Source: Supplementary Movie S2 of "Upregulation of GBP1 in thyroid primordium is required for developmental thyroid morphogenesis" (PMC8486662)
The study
The authors look for new candidate genes in patients with congenital hypothyroidism, find variants in GBP1, and test what the gene does in a human thyroid carcinoma cell line and in zebrafish embryos, where gbp1 is knocked down with a translation-blocking morpholino.

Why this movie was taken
It is the gbp1-knockdown half of a pair of live time-lapse recordings of the growing thyroid; Movie S1 is the wild-type control. Single panel, one red channel on black. Red is most likely mCherry in thyroid cells (the tg:mCherry line used elsewhere in the paper), but the reporter is not stated for this movie. The paper describes the normal thyroid primordium as having one anterior point and two posterior stripes; orientation is not labelled here. The related figure uses stills from 88 to 92.5 h after fertilization and measurements from 88 to 94 h; the movie's exact start, end and frame interval are not given. No clock or scale bar is visible in the frames seen. Many frames are repeats.

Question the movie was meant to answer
How do the shape and arrangement of the thyroid tissue behave over time in a gbp1-knockdown embryo?

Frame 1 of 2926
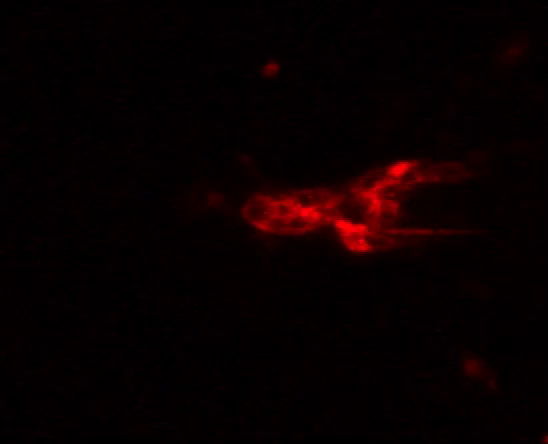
The thyroid of this zebrafish embryo is still a connected tissue with a Y-shaped layout: one rounded lobe continues through a narrow waist into two unequal arms. If the lobe is the anterior point and the arms are the posterior stripes, the basic primordium plan has formed despite gbp1 knockdown, although a single frame cannot show whether this shape is normal.

In zebrafish, thyroid cells bud from the pharyngeal endoderm, settle near the cardiac outflow tract and spread along the ventral pharyngeal vessels. They polarise around lumens, where thyroglobulin is stored and iodinated to make hormone, so growth requires cells to rearrange while staying attached. GBP1 is a large interferon-inducible GTPase that can remodel actin in other cells, so its loss could plausibly alter cell shape, adhesion or movement. The experiment tests how the tissue holds together and reshapes without it.

The reporter, probably tg-driven mCherry, outlines small dark spaces in the lobe and at the fork. These could be follicle lumens, nuclei excluding the protein, or gaps between cells. Dense patches in both arms suggest packed or strongly expressing cells. The thin straight line beside the lower arm may be a cell process or vessel-aligned tissue, but heartbeat motion could also produce it. The distant spots may be detached thyroid cells or unrelated fluorescence.

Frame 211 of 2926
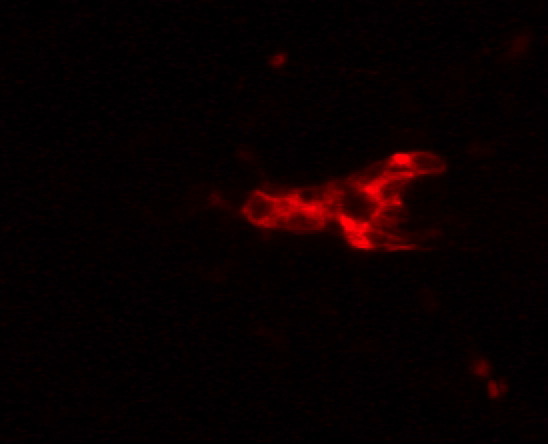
The thyroid stays in one piece while the free ends of its arms rearrange. The longer arm draws in its tip steadily: a faint, tapered extension becomes a shorter, blunt end with a sharp rim around a dimmer interior. Its densest patch stays near the same place, so the end itself is shortening rather than the whole arm moving. Cells there are probably rounding up, perhaps through actomyosin contraction or loss of grip on the matrix, although tilting out of focus could also shorten it.

At the other arm, the thin straight line is gone by about frame 106, and fine strands now trail from the arm's outer edge. This makes a stable vessel-aligned strand unlikely; short-lived cell processes or motion remain possible.

The dark space at the fork persists and a larger one is now clear at the lobe's tip, so these are probably lumens or gaps between cells, though nuclei are not excluded. Whether gbp1 loss causes the shortening needs the wild-type comparison.

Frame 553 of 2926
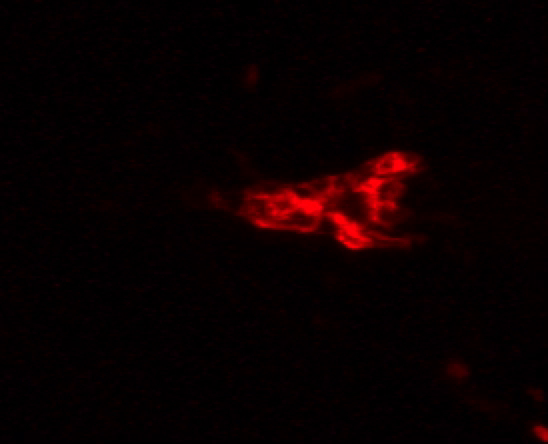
The thyroid stays connected and keeps reshaping locally, most clearly at the end of its longer arm. The rimmed compartment beyond that arm's dense patch dims and shortens, is nearly gone by frame 439, and leaves only a faint wisp. The dense patch hardly moves while a dark centre opens on its inner side, so the end cells are probably drawing in and packing around a small lumen. A nucleus, or cells tilting out of focus, could look similar.

The large dark space at the lobe's tip also fills with fine meshwork as the tip tapers, which weakens the earlier reading of it as a lumen; the space at the fork persists. The shorter arm's fine strands come together into a thicker extension, suggesting that its cells are realigning while the other arm shortens.

Two distant spots move in different directions relative to the thyroid, so they are probably motile cells, perhaps macrophages, rather than fragments it is shedding now.

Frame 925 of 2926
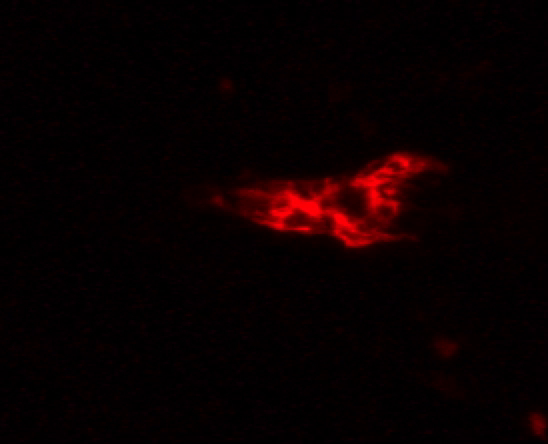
The thyroid now lengthens along its main axis without breaking apart. The longer arm reverses its earlier shortening: after frame 677 its compact end loosens into slender strands and a tapered tip grows outward, so its cells are probably elongating and extending again. The earlier retraction therefore looks like one phase of back-and-forth remodelling, not progressive collapse. The opposite lobe also draws into a narrower, fainter point, while the shorter arm's extension thins and shortens slightly. Because the arms behave differently, uniform stretching or drift alone is unlikely, though tilt could contribute.

The round dark centre in the longer arm's end does not keep its shape, which weakens my reading of it as a small lumen. Two rimmed compartments instead become distinct on that arm's inner side by frame 863; they could be cells with dark nuclei or early follicles. The fork's space persists, and another along the lobe's edge becomes better defined, so the tissue stays a connected network without gbp1 visibly fragmenting it so far.

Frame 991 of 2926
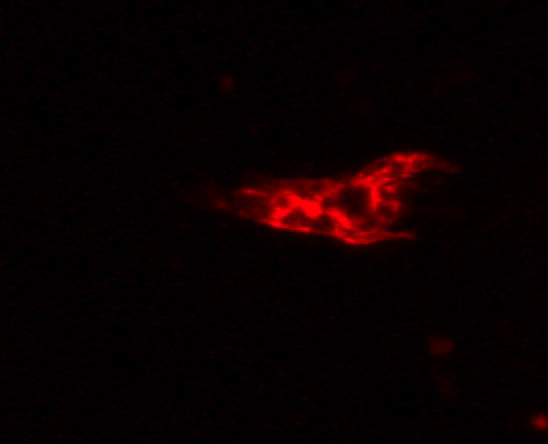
The thyroid continues the slow extension seen earlier. The longer arm's tapered tip reaches a little farther out, while the dense patch behind it becomes less compact and spreads into strands along the arm, most clearly by frames 980 to 991. The rest of the arm shifts much less, so its end cells are probably elongating and sliding past one another while staying attached, though a small tilt could add to the effect. The shorter arm does not lengthen. Its thin extension becomes more even and stronger in signal, which weakly suggests that its cells are aligning.

The two rimmed compartments on the longer arm's inner side stay in place, but the upper one blurs around frames 947 to 969 and is clear again at 980. That is probably a focus change, so I cannot call it a follicle opening or closing. The fork's space and the connections around it persist, so the gbp1-knockdown tissue is still remodelling as a connected network.

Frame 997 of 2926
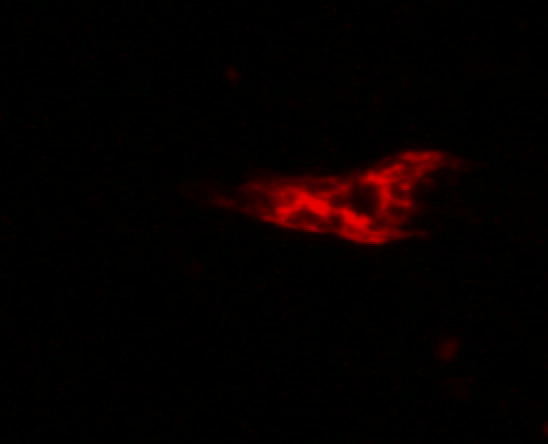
The thyroid keeps its connected, forked structure, but the recording itself changes here, so this short step cannot show cell rearrangement. Background haze and grain drop and the cell outlines soften all at once, in the thyroid and everywhere else. That fits a new focal setting, a change of imaging conditions or two recordings joined, and an unknown time may separate them.

Across the break the longer arm's end shifts toward the arm-tip side about three times as far as the lobe's tip, with the lobe and fork in between, and the distant cells shift partly the same way. Repositioning of the embryo with a small tilt or stretch explains this graded movement better than growth, so the longer arm's new tip position is not good evidence of further extension.

The strand at the shorter arm's base looks thicker and more compact beside the fork, and the arm's extension looks fainter. The softer imaging could produce both, so I do not read them as cells bunching or withdrawing. The fork's space and the two compartments on the longer arm's inner side persist, which shows that the same tissue and roughly the same plane are still in view.

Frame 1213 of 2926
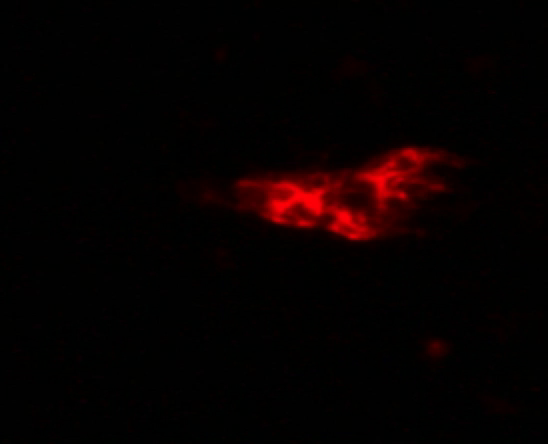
The thyroid keeps its connected, forked plan while both arms rearrange at their ends. In the longer arm, the dense end opens into a rim around a dark centre, first clear near frame 1105 and still present at 1213. This could be cells arranging around an early lumen, but a nucleus excluding the reporter would look the same, and an earlier dark centre here did not last.

On that arm's inner side, the two rimmed compartments hold until about frame 1177. Finger-like strands then point outward, but only in the newest image of this interval, which is simply repeated from about frame 1181. A similar spray appeared at the same place in a single image near frame 746 and was gone in the next, with the compartments back. A brief jolt of the tissue during scanning is therefore more likely than cells sending out processes, and the strands do not show whether the compartments are follicles or gaps. The shorter arm's extension thins to a faint strand with a small bead, so its cells are probably withdrawing or leaving the focal plane.

The lobe's tapered point becomes blunter, leaving only faint signal beyond it. The compact patch at the shorter arm's base separates into strands again, which argues against lasting cell bunching there.

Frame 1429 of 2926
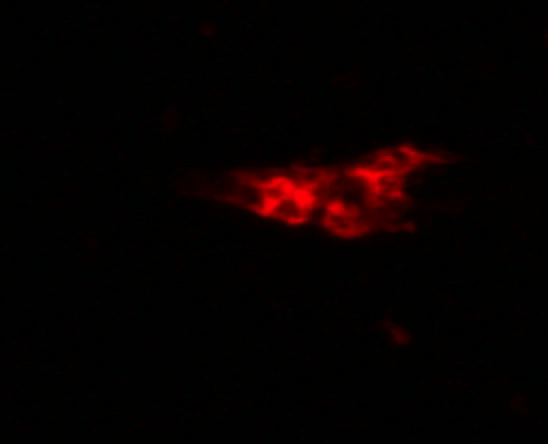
The thyroid draws its cells into more compact, rim-like groups, and the junction between the lobe and the shorter arm is loosening. At the lobe's waist, a broad dark space gradually becomes a rounder one with a continuous rim, clearest from about frame 1357. Cells may be arranging around an early lumen there, though a gap or dark nucleus remains possible. Beside it, a cleft opens as a small dark gap near frame 1306 and widens toward the outer edge by frame 1429, leaving signal in it at about a third of that in the cells on either side, so contact there is probably weakening, although the tissue elsewhere stays continuous.

The outward strands on the longer arm's inner side are gone in the next new image, near frame 1216, so they were a momentary distortion or very short-lived processes. That arm's end narrows to a single point. The shorter arm's beaded extension returns, so my suggestion that it was withdrawing no longer holds.

The nearby detached cell elongates, trails a thin process and approaches the thyroid by more than the tissue's own small shift, supporting a motile cell rather than a shed fragment.

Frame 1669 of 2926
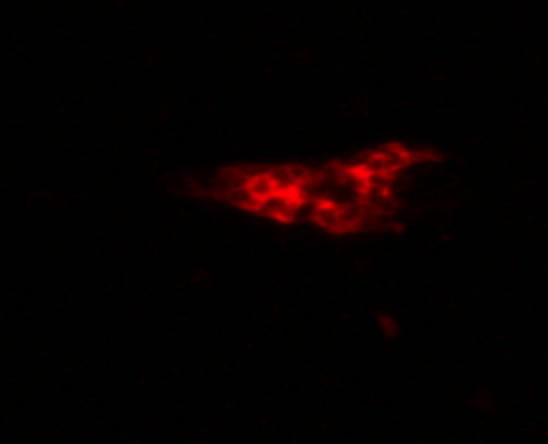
The thyroid stays joined while cells in the lobe settle into a finer network of rimmed compartments, so the knockdown tissue is still reorganising internally rather than breaking up. A round dark centre with a nearly continuous rim emerges toward the lobe's tip by frame 1629 and is clear at 1669, while the larger space at the waist flattens. That change of shape makes a steadily expanding lumen at the waist less likely. The new centre could be an early lumen, but a single cell's dark nucleus fits equally well.

The whole tissue also slides toward the lobe's tip, the lobe slightly ahead of the arms. This glide carries the longer arm's end along and, once it is allowed for, the arm has not shortened; the thickening of its tip is the only local change there. The cleft beside the shorter arm's base persists without widening, and signal still bridges its inner side, so my suggestion of weakening contact there has not led to separation. The fork's space becomes more sharply enclosed, and the longer arm's inner edge looks more beaded.

The detached cell loses its trailing process and rounds up. It now shifts mostly with the thyroid, so its approach has stalled.

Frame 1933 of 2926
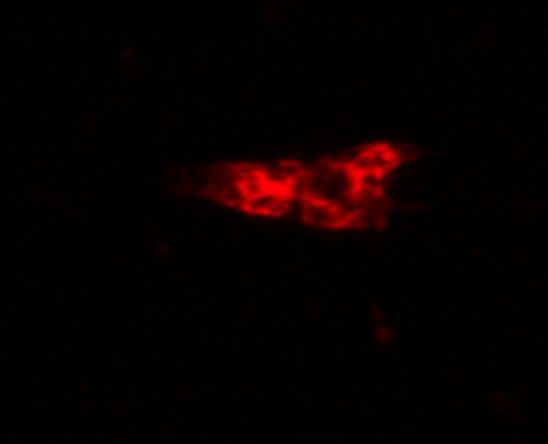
The thyroid is sorting into two denser cell groups, the lobe and the forked region, with thinner contact between them. The cleft beside the shorter arm's base looks shallower around frames 1721 to 1756, then sharpens from about 1845 and reaches farther inward by 1933, leaving a narrow inner bridge and weaker signal along the opposite edge. This revives the idea of weakening contact there, but the cleft's depth goes up and down, the tissue has not separated, and a focal shift could exaggerate the gap.

The longer arm's tip draws back about twice as far as the tissue's overall shift while its end becomes compact and bright, so its cells are probably contracting and packing together. The shorter arm gains a firmer outer rim around a dim interior. The fork's space becomes rounder, but it could be an early lumen or simply a gap between cell strands.

The detached cell resolves into two spots by about frame 1721, as its larger body moves away from the thyroid. It may have left a fragment or remain joined by a faint process; division is not established.

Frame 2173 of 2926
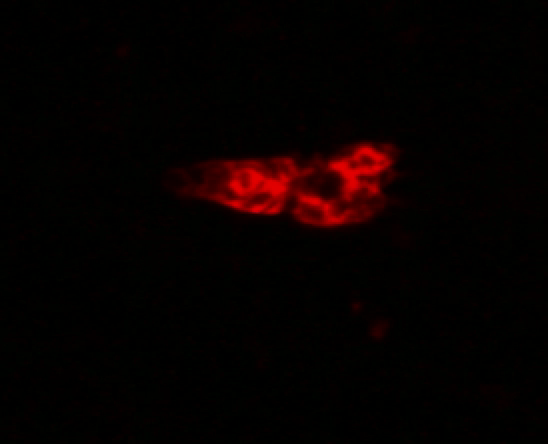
The thyroid becomes shorter and more compact without separating, mainly because its arm ends draw in. The longer arm's tapered tip gives way to a blunt end with a rim around a dark centre, most clearly by frame 2173. The shorter arm loses its end bead and most of its faint extension and takes on a smooth, rounded contour. Its cells are probably retracting processes and packing together, perhaps through actomyosin tension. The lobe, fork and arm bases glide toward the lobe's tip by similar small amounts, so overall movement does not explain the loss of the arm ends, though tilt out of the focal plane still could.

The cleft beside the shorter arm's base persists without clearly widening, so weakened contact there is still not leading to a break. The lobe's round, rimmed centre and the fork's space also persist, which fits early lumens but does not exclude a nucleus or gap.

The two detached spots move apart by frame 2053 and stay apart, making a fragment or second cell more likely than one cell body with a process.

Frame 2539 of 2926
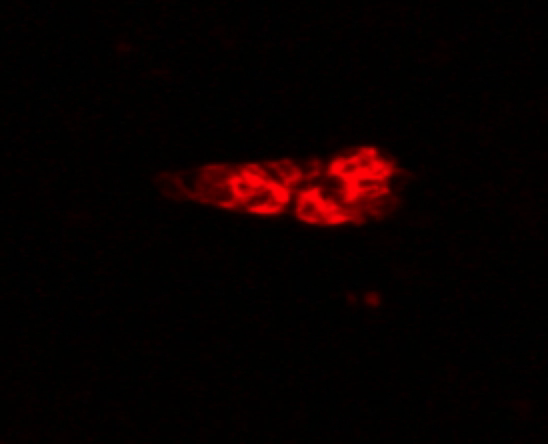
The thyroid's forked region is packing more tightly, closing in on the space at the fork. The shorter arm's base thickens from a slender rim into a dense patch that pushes toward this space, gradually through frame 2478, while the longer arm's base also fills in. The space shrinks and becomes irregular, so it behaves more like a gap between rearranging cell strands than an expanding lumen. The dark centre in the longer arm's end breaks into smaller spaces, again arguing against a stable follicle there. Meanwhile the shorter arm's outer rim turns diffuse, so its cells may be shifting toward the base, though tilt could contribute.

The lobe's faint tip reaches farther out while the lobe's body and the arm bases stay put, so the lobe itself lengthens. Its round centre comes and goes: it is lost near frame 2201, back by 2286, smaller by 2461 and open on one side from 2496. Cells or a follicle moving through the focal plane could do this, so it is not established as a lasting lumen. The cleft persists, with thin strands linking the lobe to the longer arm, so contact is narrow but not lost.

The larger detached cell moves toward the thyroid and its smaller companion, so their separation has partly reversed.

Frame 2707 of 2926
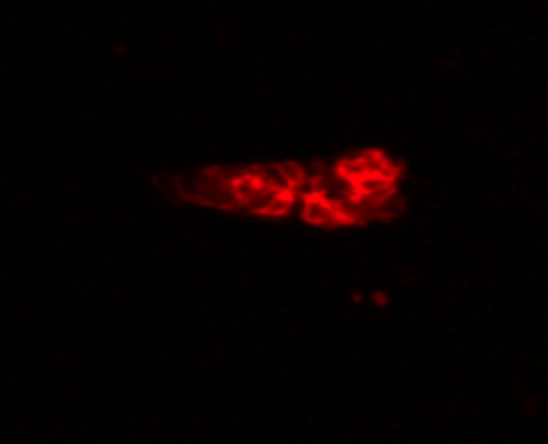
The thyroid's packing phase has eased. The tissue lengthens slightly because the arms shift away from the lobe: the lobe's tip stays in place, the lobe's body moves a little and the fork and arms move farthest. Uniform drift would not do this, so gentle stretching or a tilt is more likely. The detached pair moves with the arms at nearly constant spacing, so their shift is probably embryo or tissue movement rather than active migration.

Inside the lobe, the dense patch thins into separate strands. These surround a small rimmed space and meet at a point next to the cleft, where cells probably still adhere. The longer arm's compact mass also opens into a mesh, and a smooth, faint rim returns around the shorter arm's outer end. Because the thyroid as a whole dims by about a tenth over these frames, some of this thinning could be bleaching or a focus change. The rim's return weakens my suggestion that the shorter arm's cells had moved toward the base.

The cleft and fork space persist without a break. The strands between lobe and longer arm are faint, so contact there remains narrow.

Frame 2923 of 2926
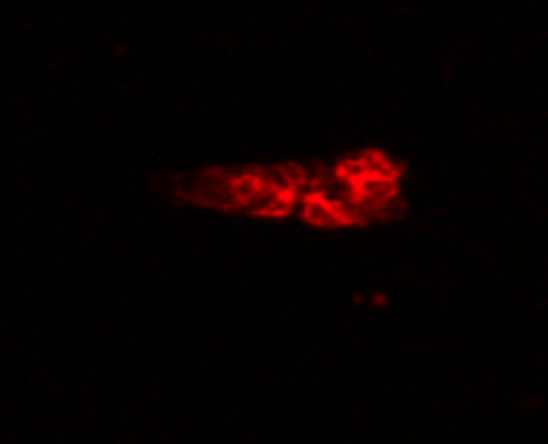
The thyroid holds its shape to the end of the recording, but almost no new evidence arrives here. One fresh image appears near frame 2736 and is then held to the last frame, so the stillness is a frozen picture and says nothing about whether cells have stopped moving. In that image the thyroid has shifted only slightly, and the detached pair has kept its place.

The lobe's tip is a little fainter in the fresh image and its small rimmed space looks slightly more open. A small focus change explains this at least as well as cells withdrawing or a lumen growing, and one image cannot decide. The detached cells are about as bright as before.

The cleft still narrows the contact between lobe and arms without cutting it. Over the whole movie, the gbp1-knockdown thyroid extends, retracts and repacks its cells, yet shows no clear break and no dark space that can be established as a lasting follicle. In the wild-type movie the thyroid lengthens and its arm ends become separate clusters, so narrow contact is not itself peculiar to the knockdown. What differs there is that the knockdown thyroid stays short and packed together.

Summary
The thyroid grows by rearranging epithelial cells; in other zebrafish work they spread along pharyngeal vessels and turn an inverted Y into a slim column by 96 h (PMC8091578). GBP1 binds actin and affects the cytoskeleton in other cells (PMC7025589), so its loss could plausibly affect this. No clock is visible, so times are frame numbers. The movie holds only about 94 different images, and from 2736 the last one is frozen.

At frame 1 the thyroid is a connected Y, a rounded lobe with two unequal arms. The longer arm draws in by about frame 553 and re-extends by 925. Near 996 the recording breaks: the image softens and the tissue jumps, so changes across it are uncertain. Afterwards the thyroid glides toward the lobe's tip, a cleft opens beside the shorter arm's base (1306 to 1429) and the lobe stretches. The arm ends draw in by 2173 and pack, perhaps through actomyosin tension, and the fork's space shrinks by 2539. The open Y has become a tapered lobe joined narrowly to a blunt mass. Dark spaces come and go, so lasting lumens are not established.

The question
The gbp1-knockdown thyroid stays in one piece, gains little length and loses its open, two-armed layout: arms distinct at 1 and 925 become a blunt, compact mass by 2173, unchanged in the last image. Overall length changes by no more than about 10%, depending on the brightness cutoff, and the tissue narrows by about a sixth. The arms' changes reverse at least once, so this is remodelling rather than steady collapse.

In wild-type Movie S1 the thyroid lengthens by about 17 to 35%, depending on the cutoff, its anterior end extends, both arms stay distinct, and their outer parts become separate clusters with at most faint links by about frame 2300. The pair therefore suggests that without gbp1 the tissue fails to spread and sort into separate groups. This is one embryo of each kind, without a scale, clock or stated reporter. Morpholino side effects, delay, tilt and a different starting shape are not excluded.

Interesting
1. The wild-type thyroid parts into clusters, while the knockdown thyroid packs together. Zebrafish with HGF/Met mutations also keep thyroid cells gathered, and there lowered E-cadherin helps cells spread (PMC11009301). Gbp1 loss might likewise leave cells too adhesive or too contractile. The difference between the two movies is fairly certain; the mechanism is a guess. Cadherin and actin reporters in several embryos, with gbp1 mRNA rescue, would test it.

2. The lobe lengthens by roughly 15 to 30% as the arms' faint outer ends withdraw, while overall length barely changes, and the cleft lies between the two regions. It may be the start of a wild-type-like separation that never completes, or an indentation by a vessel. I am fairly sure it persists from 1429, less so of its cause. A vessel marker and a longer recording would help.

3. A rimmed dark centre lies at a similar place in the lobe at frames 2173 and 2923, but it is lost near 2201 and open-sided from 2496. It may be one follicle passing through focus, different spaces, or a nucleus. Confidence is low. Z-stacks with nuclear and apical markers, then thyroglobulin or T4 staining, would distinguish these.

